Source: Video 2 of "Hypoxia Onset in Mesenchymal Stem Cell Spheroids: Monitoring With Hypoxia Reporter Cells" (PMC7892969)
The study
The authors form spheroids from human adipose tissue-derived mesenchymal stem cells carrying a genetic hypoxia reporter, and test how cell number and spheroid fabrication method affect the reporter.

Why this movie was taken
It follows spheroid formation, most likely in hanging drops (30 µl) in inverted Terasaki plates, on an incubator microscope. Grey is bright field. Green (GFP channel) is UnaG, a fluorescent protein driven by hypoxia responsive elements through HIF-1α stabilisation; its maturation does not need oxygen. Recordings for different cell numbers appear to be joined in sequence, labelled in the frames: the first is 1x10^4 cells per spheroid, the last 30x10^4; the study also used 3, 7.5 and 15x10^4. Images were taken every 1 min; formation time was 24 h. Printed clocks come from different days (24 to 29 September 2020), so they are not one continuous recording. A scale bar is present, but its value is not readable.

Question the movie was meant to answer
How do the cells arrange over time in each drop, and does reporter fluorescence change, when, where, and with what dependence on cell number?

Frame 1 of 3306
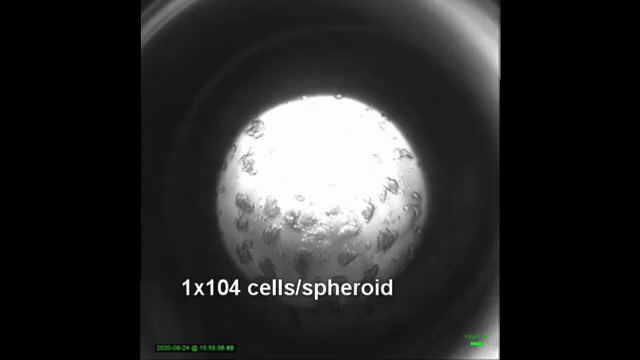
Adipose-derived mesenchymal stem cells, here about 10,000 of them, have been suspended in what is probably a hanging drop, where there is no solid surface to grip. In such drops, cells normally sink to the curved air-liquid interface, meet at its lowest point, bind through cadherins and matrix bridges, and then compact as actomyosin contraction pulls the aggregate round. Packing has a metabolic cost: oxygen enters by diffusion while every cell consumes it, so a bigger or denser aggregate should have a more oxygen-poor interior. Where oxygen falls, HIF-1α escapes degradation and drives UnaG from the hypoxia responsive elements. Because UnaG matures without oxygen, it can report even severe hypoxia, though only after transcription and translation. The experiment asks how cell number shifts that balance.

At this first time point the population has not formed a spheroid. Dark, textured patches, probably loose cell clumps, lie scattered across the drop, with a denser granular band near its middle and small rounded bodies that may be single cells between them. Some patches could instead be marks on the well, which later movement should settle. No UnaG signal is evident, as expected for dispersed cells, but the saturated bright field could mask weak fluorescence.

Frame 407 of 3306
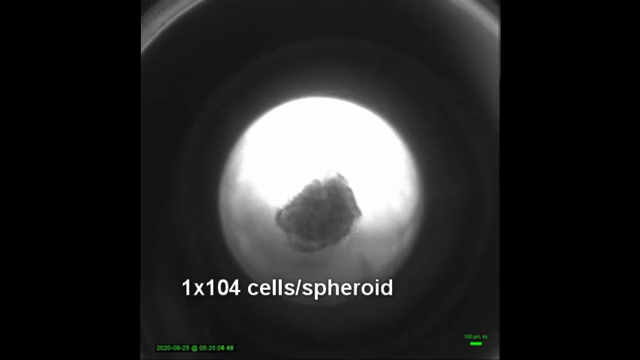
The mesenchymal stem cells have assembled into one cohesive aggregate in about 13.5 h by the printed clock, in two steps. Over the first hours, scattered ragged patches tightened into compact, rounded clumps, probably as cell-cell adhesion and actomyosin tension minimised each clump's surface. The clumps then converged and fused near the drop's centre, fastest between about 7 and 9 h, when the periphery largely emptied. They probably slid down the curved interface once compact and heavy enough, though contractile bridges could also have pulled them in. Their movement shows that the patches were cell clumps, not well marks.

Since then the lobed mass has lost its visible clump boundaries, shrunk slightly and darkened, which fits cells packing into a thicker, denser tissue. It remains angular, so rounding is incomplete. No UnaG signal is evident: the interior may still be well oxygenated, or reporter build-up may lag, and bright transmitted light could hide a weak signal.

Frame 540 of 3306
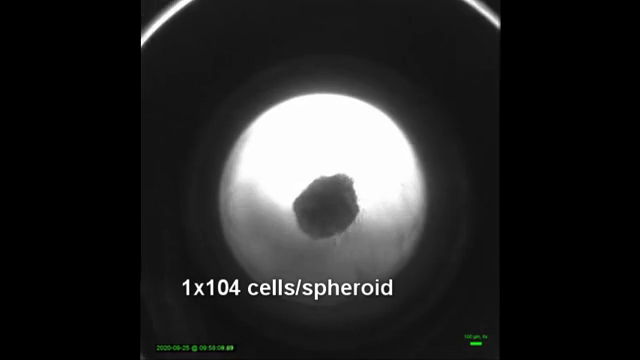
The mesenchymal stem cells keep thickening their fused aggregate, but it changes its outline mainly by tipping as a body. Over most of these 4.5 h its projected area falls only about 6% while its interior darkens, as expected if the same cells stack deeper. Slow actomyosin tension transmitted through cell-cell contacts probably drives this.

At about 06:30 the aggregate swings into a different outline from one image to the next, and by about 06:50 it swings back close to its earlier orientation, somewhat smoother. That is too fast and too reversible for contraction; the tissue probably rocks on the liquid surface, where it has little grip. A rim-like lobe, perhaps a folded edge or late-fusing clump, persists on one flank until 09:46.

In the last 12 minutes the area drops by a further sixth and the lobe is no longer distinct, making the total loss about a fifth. The focus changes in the same step, so another tip or the changed view explains this better than sudden compaction. One corner still projects, so rounding remains incomplete.

No UnaG signal is visible. A thicker tissue should challenge oxygen supply to its core, but this view cannot separate adequate oxygen from reporter delay or masking, and darkness alone is not evidence of hypoxia.

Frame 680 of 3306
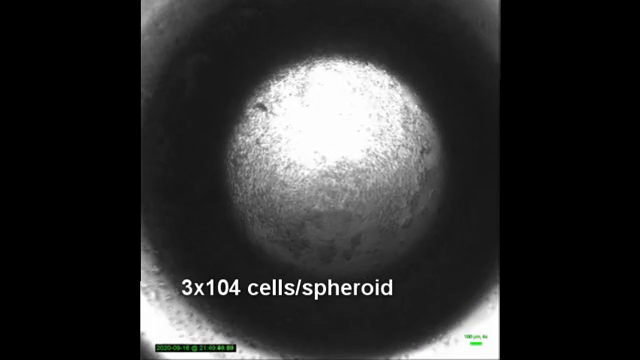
This is a different drop, with about 30,000 mesenchymal stem cells that are still mostly dispersed, so the change from the compact aggregate is not disassembly. The cells form a fine, nearly continuous speckle across the drop, probably a layer settling on its curved surface. A few darker patches near the margins may be early clumps or debris; movement will tell. The 10,000-cell drop was already patchy at its first view. This more even layer could mean that crowded cells link into one sheet rather than separate islands, or simply that this drop was caught at an earlier stage.

If these cells eventually pack as tightly, three times the number would give a spheroid about 1.4 times wider, with a longer oxygen diffusion path to its core. No UnaG signal is evident, as expected before packing, though bright transmitted light could hide weak fluorescence. The smaller aggregate also showed none when last visible.

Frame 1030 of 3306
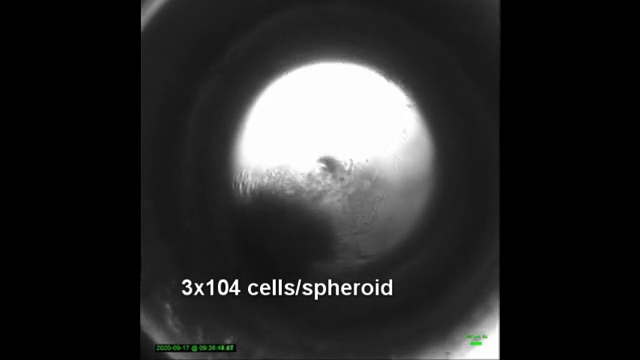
The 30,000 mesenchymal stem cells have drawn their dispersed layer together over about 12 h by the printed clock, but have not visibly formed one central spheroid. The layer cleared unevenly. Within about 2 h, one side emptied to scattered small clumps and a ragged clump appeared near the centre, while the opposite flank kept its dense speckle. That remnant then shrank toward its own margin over several hours, probably as adhesive cells contracted as a linked sheet, though sliding or flow along the liquid surface could also have moved it. Such an off-centre retreat partly supports the sheet idea over separate islands.

The central clump darkens by about 10 h but looks too small to hold most of the cells. From about 4 to 5 h, darkness also covers part of the margin on the gathered flank, and between 09:12 and 09:24, from one image to the next, a large, blurred dark body enters the clear part of the drop there. Contraction should not act so fast, so the collected tissue may have slipped into view, but a shadow or a change in drop shape is also possible. No UnaG signal is evident, and this darkness does not report hypoxia.

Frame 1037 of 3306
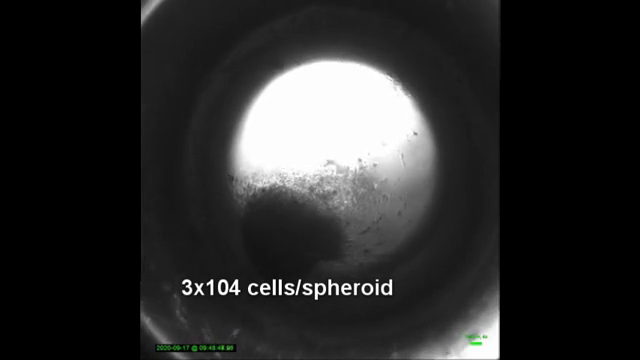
The 30,000 mesenchymal stem cells show no clear rearrangement over these 10 minutes by the printed clock. The drop and its contents come into different focus together: grains, scattered clumps and drop margin all sharpen or shift slightly at once. That is more likely a change in focus or drop position than migration or contraction, which should be slow and local.

The new view still helps. The dark body on the gathered flank now has a firmer, rounded edge, making a thick cell aggregate somewhat more plausible, though its smooth, featureless interior still fits a shadow or drop curvature. Many grains, probably cells or small clusters, remain beside it, so recruitment looks incomplete if it is the aggregate.

The central clump turns from dark to pale and fragmentary, too quickly for tissue loosening, so its earlier darkening should not be read as compaction. No UnaG signal is evident.

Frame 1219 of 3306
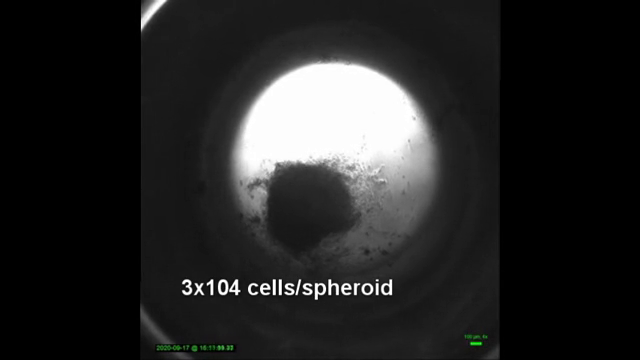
The 30,000 mesenchymal stem cells have gathered most of their visible mass into one thick aggregate, which moves inward from the flank and compacts over about 6.4 h by the printed clock. Its rough, granular margin, now clear of the drop edge, shows that the earlier dark body was tissue rather than a shadow.

The inward shift and most of the narrowing occur before about 14:11, then nearly stall. Gravity could carry a denser mass toward the drop's lowest point, while actomyosin tension tightens it; a change in drop shape could add to the shift. Cells along the inner fringe thin out as the margin advances, probably through incorporation, but those on the outer side draw into small separate clumps that remain unmerged.

A pointed corner persists, so surface tension has not yet rounded the tissue. No UnaG signal is evident despite the thicker packing, leaving core oxygenation unresolved.

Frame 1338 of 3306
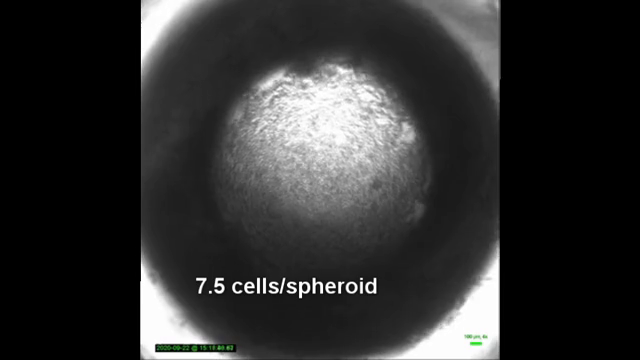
This is a third drop, so the scattered cells are a fresh start and not a breakdown of the 30,000-cell aggregate, which was still angular and showed no evident UnaG when last seen. The label presumably means 75,000 mesenchymal stem cells. They form a dense, continuous granular layer with no central aggregate and almost no clear gaps, fuller than the first view of the 30,000-cell drop. If the scale bar is 100 µm, as it appears, this many cells should exceed a single layer across the drop and probably lie several deep.

Toward one margin the texture coarsens into ridges and the edge is notched. Adhering cells may already be pulling the layer into folds there, but uneven settling or the drop's curvature could look similar; later retreat of that edge would favour contraction.

No UnaG signal is evident. Oxygen demand is already higher here, but a spread layer near the air interface should be well supplied. Packed equally tightly, it would be about twice as wide as the 10,000-cell spheroid.

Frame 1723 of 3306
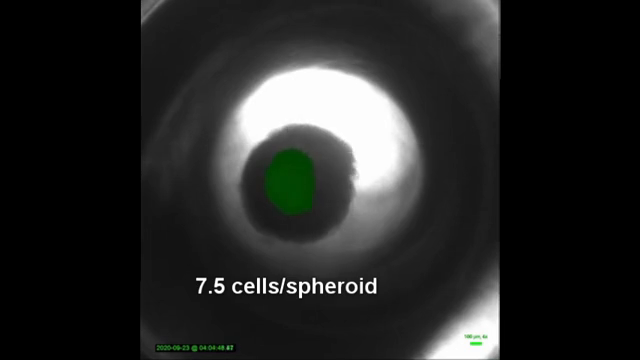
The 75,000 mesenchymal stem cells have built a compact spheroid whose interior now reports hypoxia. UnaG first appears as a small patch at about 02:04, some 10.8 h into this recording, and spreads into a broad core over the next two hours; the smaller aggregates showed none after about 18 h. That fits a greater oxygen burden with cell number, though each is a single drop.

The cells first retracted as one cohesive sheet, freeing the ridged, notched margin early, which supports contraction there. By 19:26 they formed a disc with a dense rim and paler middle, probably because the edge thickened first; it then shifted and turned abruptly at about 21:00, rounded and darkened. Shrinkage nearly stalled before UnaG appeared, so oxygen consumption and reporter build-up probably set the delay.

UnaG-negative cells surround the core in a shell about 200 to 340 µm wide, as expected if outer cells receive more oxygen. The core sits away from the ragged flank, perhaps where tissue is thickest. Its uniform, sharp edge suggests a display threshold, so weaker signal may be hidden.

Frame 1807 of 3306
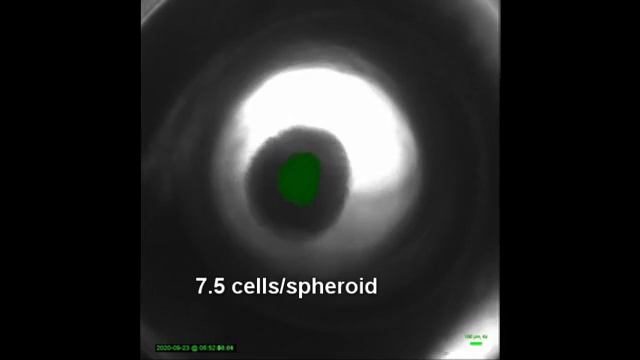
The 75,000-cell spheroid is turning as one body while its hypoxia-reporting core stays fixed within it. Between 04:04 and about 05:26, the ragged flank and the flatter core edge facing it swing round together by roughly a quarter turn, largely in two quick steps near 04:10 and 05:10. This shared motion shows that the UnaG signal belongs to a particular group of cells. The tissue probably rolls as its shape and centre of mass change, with little grip on the liquid surface.

The flank also smooths and the outline narrows slightly, consistent with continued adhesion and contraction. Between 06:40 and 06:52 the spheroid and core turn or tilt once more, and their long axes are upright again.

The visible core grows by about a sixth until 05:04, then declines. From about 05:26 to 06:40 it loses roughly 15%, for most of that time without a clear change of orientation, so a real fading has probably begun; it drops by another fifth as the body turns, which fits a new viewing angle. Recovered oxygen need not explain this, because existing UnaG should outlast brief reoxygenation. Photobleaching, or less reporter being made, could also take edge cells below the display threshold.

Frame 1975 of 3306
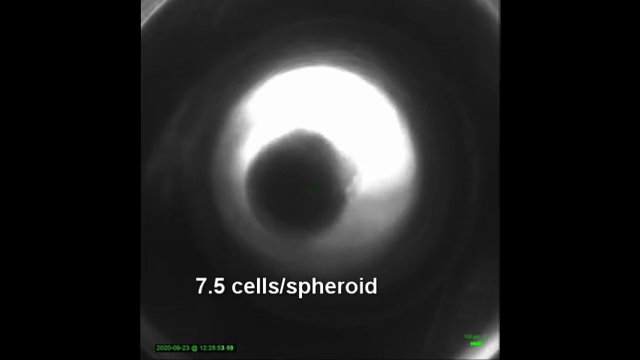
The 75,000-cell spheroid is losing its detectable UnaG signal without falling apart. Over about 5.5 h the reporting core shrinks steadily from its edge, to roughly a quarter of its area by about 11:25, and only specks remain an hour later. The spheroid's overall width changes little.

A fading signal with a central peak would contract like this under a display threshold, so the retreating edge need not trace oxygen moving inward. The long decline makes tilt or focus alone less likely. Cells might consume less oxygen or curb HIF-1α through feedback, letting UnaG turn over; photobleaching, loss of its bilirubin chromophore, core cell death or darker tissue blocking light could look similar. The tissue's darkening gives no sign of loosening that would ease oxygen supply.

A ragged fringe reappears on one flank from about 07:52, either turning into view or from loosening surface cells. The earlier smoothing may therefore have been rotation rather than contraction. The last signal lies toward this flank, not centrally.

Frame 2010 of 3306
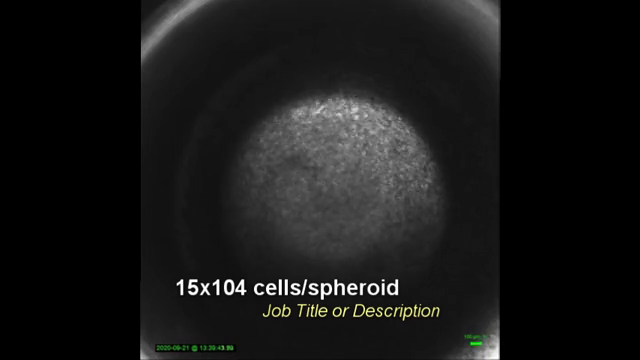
This is a fourth drop, with 150,000 mesenchymal stem cells, again before aggregation. In the 75,000-cell spheroid, the last UnaG speck faded almost to nothing by 12:40 with no change in tissue shape, continuing the decline.

The new cells form an unbroken granular blanket with no clear gaps, separate clumps or central mass. If the bar is 100 µm, they should lie roughly ten deep across the visible drop, which may be why so little light passes through, though lower illumination would look the same. Individual grains are crispest along one curved flank, probably because the layer is in focus or thinner there; no retreating edge or folds are clear yet.

No UnaG signal is evident, and in this dimmer view masking by transmitted light is less likely. A stack this deep could already limit oxygen for some cells, but the reporter needs time to accumulate. If demand drives the response, UnaG should appear sooner or over a larger core than with 75,000 cells.

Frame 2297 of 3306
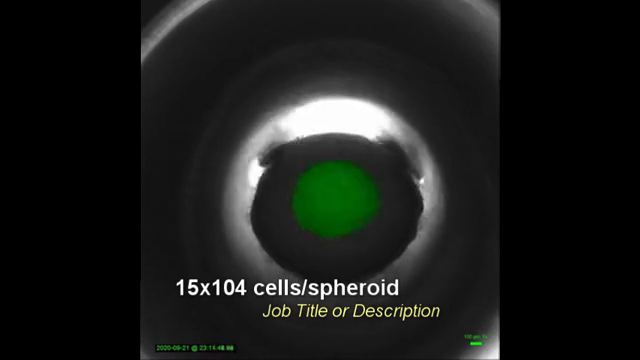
The 150,000 mesenchymal stem cells retract into a thick disc whose middle reports hypoxia sooner than in the 75,000-cell drop. UnaG specks appear near the centre by about 20:03, some 6.4 h into this recording against about 10.8 h before, as expected if demand drives the response. HIF-1α was probably stabilised earlier, since UnaG needs time to accumulate.

The blanket peels off one margin between 15:13 and 16:50 and retreats as a cohesive sheet, leaving stragglers that later vanish from the gap, probably by joining it. UnaG then precedes rounding, so a deep layer seems enough to starve its middle of oxygen. The specks merge into a broad core by about 21:00, probably as many central cells cross the display threshold together; between 21:39 and 23:14 it brightens and grows by about a third.

Meanwhile the tissue narrows slowly. Then, between 23:03 and 23:14, one edge flattens between two ragged shoulders from one image to the next, too fast for contraction alone, so the tissue may have begun to fold or tilt. The UnaG-negative shell is about 230 to 390 µm wide where visible.

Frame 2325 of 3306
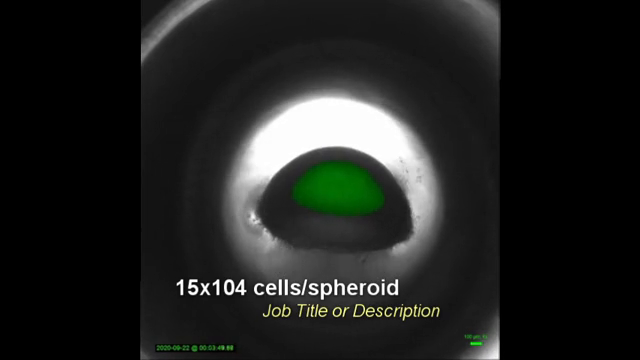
The 150,000-cell tissue probably tips or folds rather than contracting evenly, turning from a broad disc into a dome with a flatter base. Most of the change is complete within about 11 minutes, before 23:25. The tissue narrows mainly along one axis while its width changes little. Slow actomyosin tension may have curled the sheet until its balance or its hold on the liquid surface gave way. After that, the base flattens and the dome tilts only slightly.

The UnaG core changes shape with the tissue: its visible area falls by roughly a quarter to a third, yet it becomes slightly wider. That fits the same hypoxia-reporting cells seen from another angle or folded with the sheet, not recovered oxygen, because UnaG should not clear so fast.

The UnaG-negative layer is now only about 130 µm wide on the smooth convex side but roughly 300 µm toward the base, so the earlier shell width was a projection, not a measure of oxygen penetration.

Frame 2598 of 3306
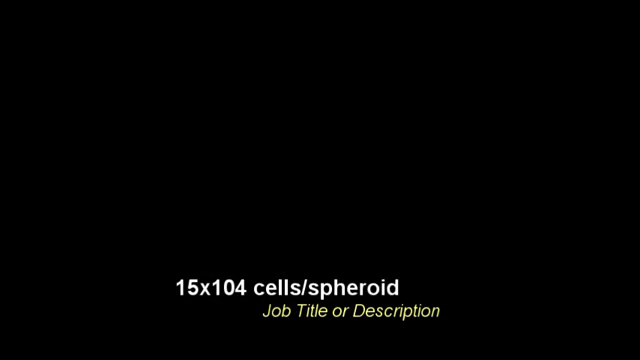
The 150,000 mesenchymal stem cells round their dome into a nearly spherical tissue while its core keeps reporting hypoxia. Narrowing is fastest before about 01:40, as the ragged shoulders smooth and stragglers largely disappear, then slows. The flat base tilts and is only beginning to curve by 06:50. No images cover the next 3 h; by 09:48 the base bulges outward and a notch divides the core's basal edge into two lobes. Contraction and tissue surface tension probably close the folded underside, though rolling during the unseen hours could also hide it.

The visible UnaG area grows by roughly a third by 11:46, mainly toward the base, as the tissue's outline shrinks; nearly half of this gain lies across the gap. More cells may have crossed the display threshold, or folding may have brought reporting cells together. The notch, perhaps a seam, largely fills in by 11:46. Signal intensity does not rise and appears slightly lower, so deepening hypoxia is not shown. Still, UnaG persists for nearly 16 h after first appearing, longer than in the 75,000-cell spheroid.

The blank view now is missing image data, not loss of tissue or reporter.

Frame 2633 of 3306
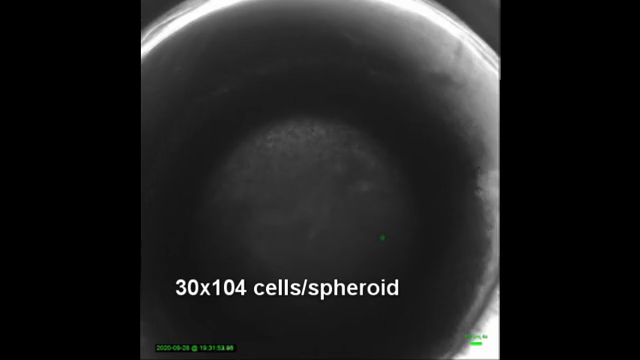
This is a fifth drop, where about 300,000 mesenchymal stem cells form a tissue that nearly fills it and may already have begun to pull off one margin. On that flank a ragged, notched edge borders a brighter gap, which fits early retraction of a cohesive sheet, though uneven settling could leave the same edge. The broad dark ring around a paler, granular middle may include cells piled deeper toward the edge, but a similar ring surrounded even the sparse 10,000-cell drop, so drop curvature probably darkens much of it.

A single UnaG-channel speck, perhaps 40 µm across, lies off-centre in the paler zone. This is the start of the recording, against about 6.4 h before UnaG appeared with 150,000 cells. Higher oxygen demand during an unseen assembly period could explain that, but one speck this early more easily fits a few cells carrying UnaG from before seeding, or autofluorescent dead cells. Growth or merging with new specks would support developing hypoxia.

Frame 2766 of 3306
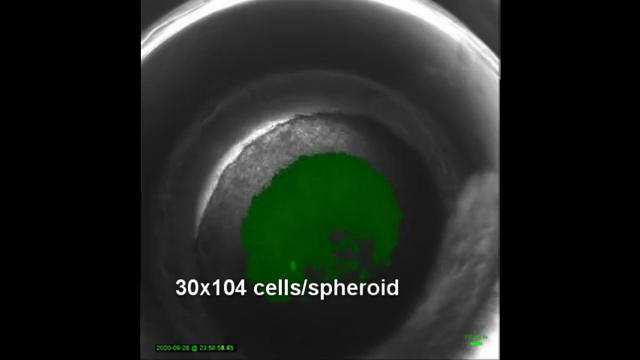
The 300,000 mesenchymal stem cells now report widespread hypoxia, the earliest onset so far. New, faint UnaG specks are clear by about 21:55, some 2.4 h into this recording and well away from the original speck, which had drifted about 0.3 mm and stayed isolated, so it was probably not the start of this response. This extends the trend with cell number, although assembly time before recording is unknown.

By 22:31 UnaG-positive patches form a broken arc around a negative middle. They merge into a horseshoe by 23:07 and largely fill in by 23:56, leaving small gaps on one side. The tissue also moves meanwhile: between about 22:31 and 22:55 the bright speck crosses from one arm of the arc to the other, and the reporting pattern seems to turn the same way, probably by more than a quarter turn. A further turn of roughly 35° follows in the last 12 minutes. The arc may mark where the tissue was deepest, but new reporting and reshaping are mixed here.

The notched flank keeps retreating, which supports early retraction. Between 22:31 and 23:07, a second margin clears, exposing pale, granular UnaG-negative tissue beside a bright gap. The sheet probably detached or folded there, which may have left it freer to turn.

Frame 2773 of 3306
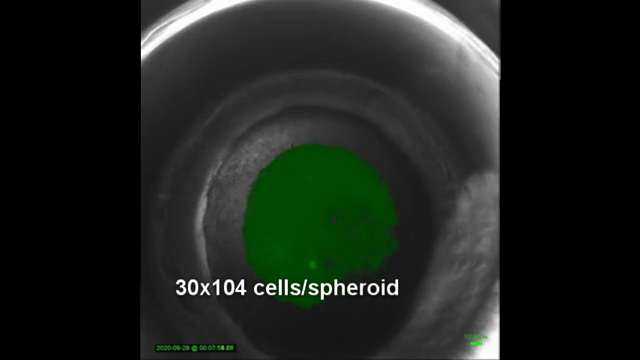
The 300,000-cell tissue probably slips and turns abruptly as it peels off the drop surface, much as the 150,000-cell sheet tipped within about 11 minutes. The shift appears between consecutive images about 11 minutes apart, too fast for steady actomyosin contraction alone; tension stored in the sheet may have been released when an attachment gave way. The bright UnaG speck moves about 0.15 mm, and the cleared margin and core swing the same way by roughly 25°, continuing the earlier turning. The speck also ends nearer the core's centre line, suggesting tilt or folding as well. A new stretch of edge comes clear on the adjoining flank, while the pale, granular UnaG-negative tissue narrows and darkens, as expected if it curls thicker or tilts.

The UnaG core becomes rounder, its gaps shrink and its visible area grows by a few percent. Some cells may have just crossed the display threshold, but cells overlapping as the sheet moves could fill gaps too, so this is weak evidence for spreading hypoxia.

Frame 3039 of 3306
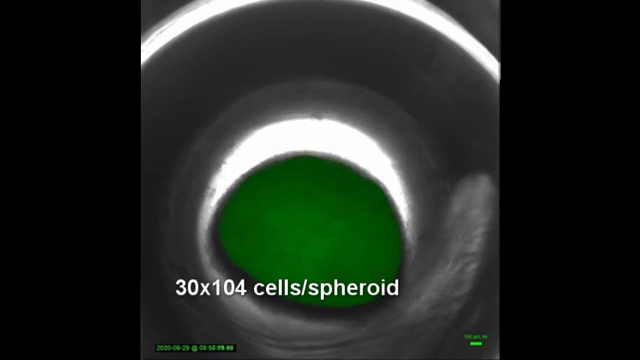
The 300,000-cell tissue finishes pulling free, then its hypoxia report spreads nearly to the margin. Around 00:15 it turns once more, roughly 30° in the same sense between two images, and its pale UnaG-negative flank goes out of view or thickens. Most retraction occurs before about 03:07, as a cleared crescent opens along one flank; afterward the outline becomes a smooth oval and narrows only slightly, probably through continued contraction.

The UnaG core first loses nearly a quarter of its visible area by about 03:00, probably through contraction, reshaping or tilt, then grows by roughly 40% by 08:56. This spread occurs in a nearly stable tissue and the signal also brightens, so overlap alone no longer explains it well. Patchy UnaG beside the freed flank at about 07:40 merges by 08:56, as expected if outer cells cross the threshold unevenly. The negative shell there thins from about 300 to 50 µm. Cells probably deplete oxygen faster than the drop resupplies it, though UnaG accumulating under steady hypoxia, or scattered light from a brighter core, could also advance the edge.

The isolated bright speck moves inward with the turn and is gone by about 00:31, perhaps rolled out of view, supporting its separate origin only weakly.

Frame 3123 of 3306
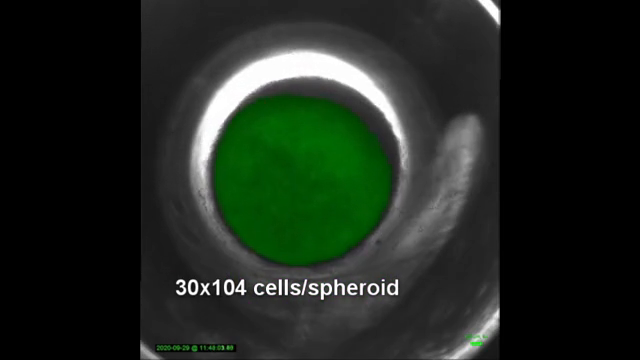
The 300,000-cell tissue probably rolls or unfolds again between 08:56 and 09:33, then resumes slow compaction while UnaG fills its newly visible side. Its flattened oval becomes nearly round and the bright gap beside it narrows, unlike contraction. A UnaG-negative layer reappears on the freed flank, widening from about 50 to 150 µm, while a ragged negative patch appears at the opposite margin. The earlier thinning therefore cannot be taken as a reliable measure of oxygen penetration; part of it may have been orientation.

That patch fills inward by about 10:28 while the outline stays nearly steady. Its cells are probably crossing the display threshold as UnaG accumulates, though a slow tilt could contribute. The freed margin retreats about 50 µm by 11:22, consistent with gentle contraction. By 11:48 the whole well has shifted in view; the negative layer is lopsided, so the move may have turned the tissue slightly. Hypoxia reporting persists without a clear further spread.

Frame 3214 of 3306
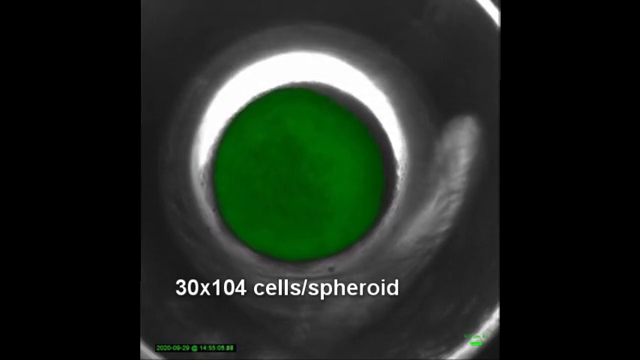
The 300,000-cell tissue turns slowly as one body and carries its hypoxia pattern with it. By 14:55 the UnaG-negative crescent, a brighter UnaG band just inside it and a small particle at the opposite edge have all swung the same way, by roughly 30 degrees. Most of this happens after about 13:22, over an hour or more, unlike the earlier abrupt slips. Uneven contraction probably shifts the centre of mass until the tissue rolls, though flow in the drop could also turn it.

The crescent thins where it began, from about 150 to 40 µm, and widens to about 115 µm on the neighbouring side. The UnaG area changes by only a few percent, so this is mostly relocation rather than new hypoxia. The lopsided shell therefore belongs to particular cells or tissue shape, not simply to the best-supplied side of the drop, although long-lived UnaG would lag any change in oxygen. The outline narrows slightly, as expected if compaction is nearly complete.

